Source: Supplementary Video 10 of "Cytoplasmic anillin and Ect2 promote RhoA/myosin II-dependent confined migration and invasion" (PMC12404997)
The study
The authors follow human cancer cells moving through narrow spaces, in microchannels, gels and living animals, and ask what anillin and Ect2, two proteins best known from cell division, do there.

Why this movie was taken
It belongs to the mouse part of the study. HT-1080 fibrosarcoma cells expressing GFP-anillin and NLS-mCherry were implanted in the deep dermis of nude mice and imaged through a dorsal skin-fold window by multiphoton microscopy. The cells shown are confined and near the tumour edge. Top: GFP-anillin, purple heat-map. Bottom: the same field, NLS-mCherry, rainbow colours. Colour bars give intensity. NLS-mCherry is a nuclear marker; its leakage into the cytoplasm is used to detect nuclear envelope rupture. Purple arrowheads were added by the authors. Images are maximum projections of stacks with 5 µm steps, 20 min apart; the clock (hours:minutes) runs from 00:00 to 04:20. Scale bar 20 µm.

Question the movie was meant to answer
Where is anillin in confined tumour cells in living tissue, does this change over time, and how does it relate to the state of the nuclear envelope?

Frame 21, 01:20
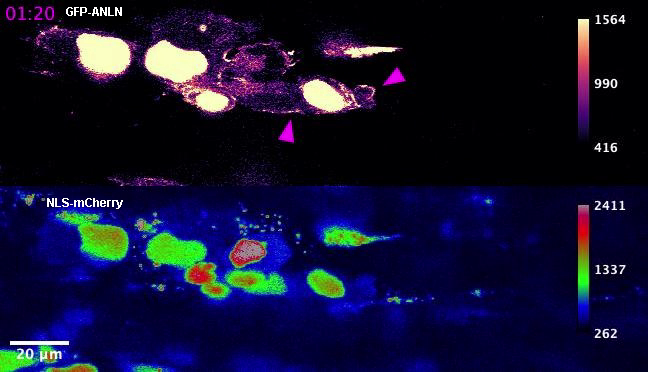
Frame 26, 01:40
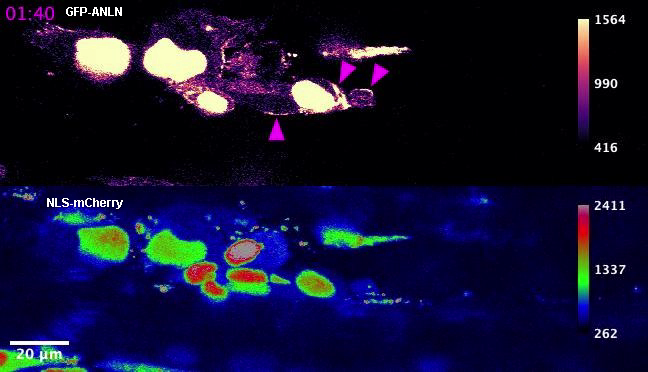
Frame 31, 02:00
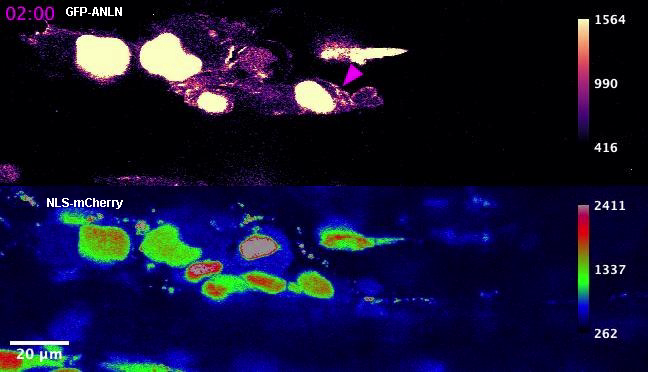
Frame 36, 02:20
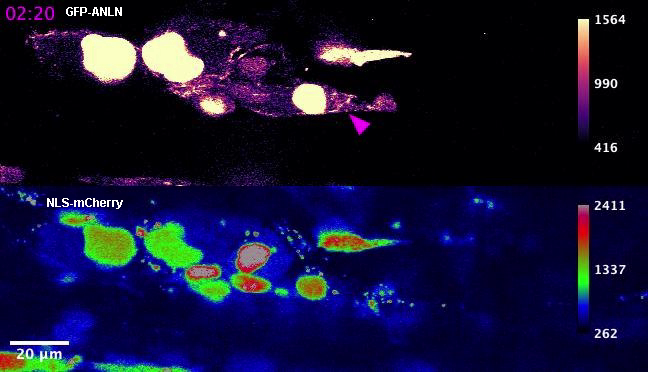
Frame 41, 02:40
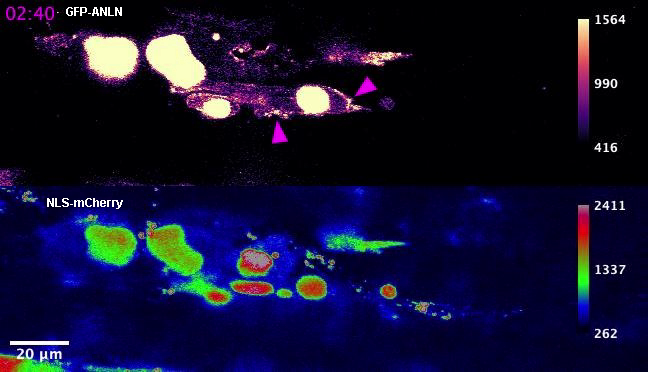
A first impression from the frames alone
An anillin crescent forms twice behind the nucleus, each time as the nucleus moves away from it. Seen: at 01:20-01:40 anillin strands run roughly parallel to the nuclear edge and thicken into a band while the nucleus backs away. They loosen at 02:00 as it stalls. At 04:00-04:20 a similar looped crescent forms at the same end as nucleus and tip move the same way again. The summary treated the first band as a single episode, but the shared geometry suggests a recurring state. Established: anillin scaffolds RhoA, actin and myosin II. Inference: the crescent could be an episodic interphase contractile cap that pushes the nucleus without visible envelope rupture. Two episodes do not show periodicity or cause. Folded membrane, or pulling from the other end, could give the same picture.

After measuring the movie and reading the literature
Anillin cap brightens twice behind a tumour-cell nucleus
In one tumour cell squeezed inside mouse skin, a rim of the protein anillin at one cell end brightens twice while the nucleus and that part of the cell shift inward; the authors already plot this brightening, and whether the rim pushes the nucleus was not tested.

What is missing comes first. This movie has no membrane, actin, myosin or RhoA signal, was sampled every 20 minutes, and shows one marked cell. Cause cannot be tested. The one available test of a lead found none, and the relation was not found in the other movie I measured.

The cell lies in a narrow tissue track, its nucleus filled with GFP-anillin and a thin anillin rim at its right-hand end. The first reader saw the rim thicken twice, each time as the nucleus moved away, and suggested a cap that pushes the nucleus.

The two brightenings are there. The 70 frames hold 14 real images, so each episode is two time points. Bright rim pixels rise from 26 to 83 and 144 at 01:20-01:40, fall, then rise from 13 to 71 and 88 at 04:00-04:20. The nucleus shifts left 8.2 and 4.7 um in those spans; neighbours do not share the shift. All 4 fast steps end bright, and 0 of 9 others do, but cut-offs were chosen afterwards and a shift test gives p 0.077.

'Moves away' is not supported as net movement: the band stays 9-12 um from the nuclear centre. Against my reading, that distance grows about 1 um in the second step of each bout, and the edge gap grows from 01:40 to 02:40 as the band loosens. The two shapes also differ: a band at a lobe neck while the nucleus shortens, then a cap on a blunt tip while it lengthens. At 02:40, without inward movement, the rim is nearly as strong as at 04:00 in a wider zone, and a focal change deepens the later trough.

In channels, by eye, a rear crescent is lasting: in Video 1 it persists while the nucleus falls back and later advances; in Video 5 it follows an advancing nucleus. Videos 7 and 9 showed no clear paired case by eye and were not measured.

The source paper already holds the fluctuation. Extended Data Fig. 3d,f appears to show this cell and plots a sharp peak and a late second rise as 'fluctuating accumulation of ACEs'. Extended Data Fig. 2 shows anillin and actin co-fluctuating along retracting rear membrane. Rear retraction through Ect2-RhoA and rear pushing on confined nuclei are published. What is left is an unplotted same-interval association in one cell and two bouts. That retraction or cortical compaction explains it is my inference, about 0.65; the pushing cap is neither shown nor excluded.

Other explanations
These are not exclusive. 
1. Contractile cap pushing the nucleus: about 0.25. For: anillin binds RhoA, actin and myosin (paper text); rear pushing in confinement has been proposed and supported. Against: no lead at 20 min sampling; nuclear length falls in one bout and rises in the other; cap persists during nuclear fall-back in Video 1. Untested: myosin, ablation. 
2. Passive folding or crowding of membrane and cortex: about 0.35 as at least a contributor. For: looped strands, projected 5 um steps. Untested: no membrane marker. 
3. Pulling from the other end: about 0.2 for episode 2. For: left nuclear edge advances 6.2 um against 3.4 um for the right edge, 220 to 260 min; bright anillin left of the nucleus jumps to 273 pixels at 04:20, though that zone can include neighbouring structures. Against: in episode 1 the right edge moves a little more than the left (8.6 vs 7.6 um). 
4. Focus or projection: about 0.1 for the whole pattern, about 0.3 for the depth of the later trough. 
5. Unnoticed envelope leakage: about 0.1. The plotted NLS N/C, read by eye, is about 2.1-2.9 and partly below the 2.5 that Methods use for cytoplasmic NLS positivity, yet the figure reports no detectable rupture. No abrupt drop at either peak.

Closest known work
Nearest: PMC12404997 (source; opened in passages and figures): apparently the same cell and the same anillin fluctuation. Left as new: only the same-interval association with nuclear displacement, in 1 cell and 2 bouts. 
PMC10802709 (its preprint, opened in passages): polar anillin recruited during nuclear entry and enriched at rupture; also in vivo without rupture. 
PMC6863396 (opened in passages): Ect2-RhoA-driven rear retraction in 3D matrix; same rear-contractility logic, no anillin in the passages read. 
PMC11338266 (opened in passages): rear cortical contractility adds pushing on the confined nucleus, with a rounded actin-enriched rear cortex; in vitro, other cells, no anillin in the passages read. 
PMC9000090 and PMC7480866 (search listings only, not opened): pulsatile cortex model; rear-squeezing model.

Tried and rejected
Phase correlation of the mCherry panel returned near-zero shift at every step, probably because fixed display structure dominates; not used, neighbour nuclei used instead. 
Cell-tip tracking by width jumped between lobe and body; retraction of the outermost tip is therefore not measured, only the inward shift of the bright band. 
Brightness vs NEXT displacement: no signal; at 20 min this cannot exclude a shorter lead. 
Step change in brightness vs same-interval displacement: rho 0.52, p 0.067. 
Video 8: no directed relation; a post hoc link to unsigned displacement (rho 0.62-0.66, nominal p 0.01-0.02), with little net motion and a zone that misses part of the far tip. 
Zone and threshold varied: 01:40 always highest, but 02:40 comes close to 04:00 in wide zones. 
Not run: correlations repeated in the wide zones; measurement of Videos 7 and 9.

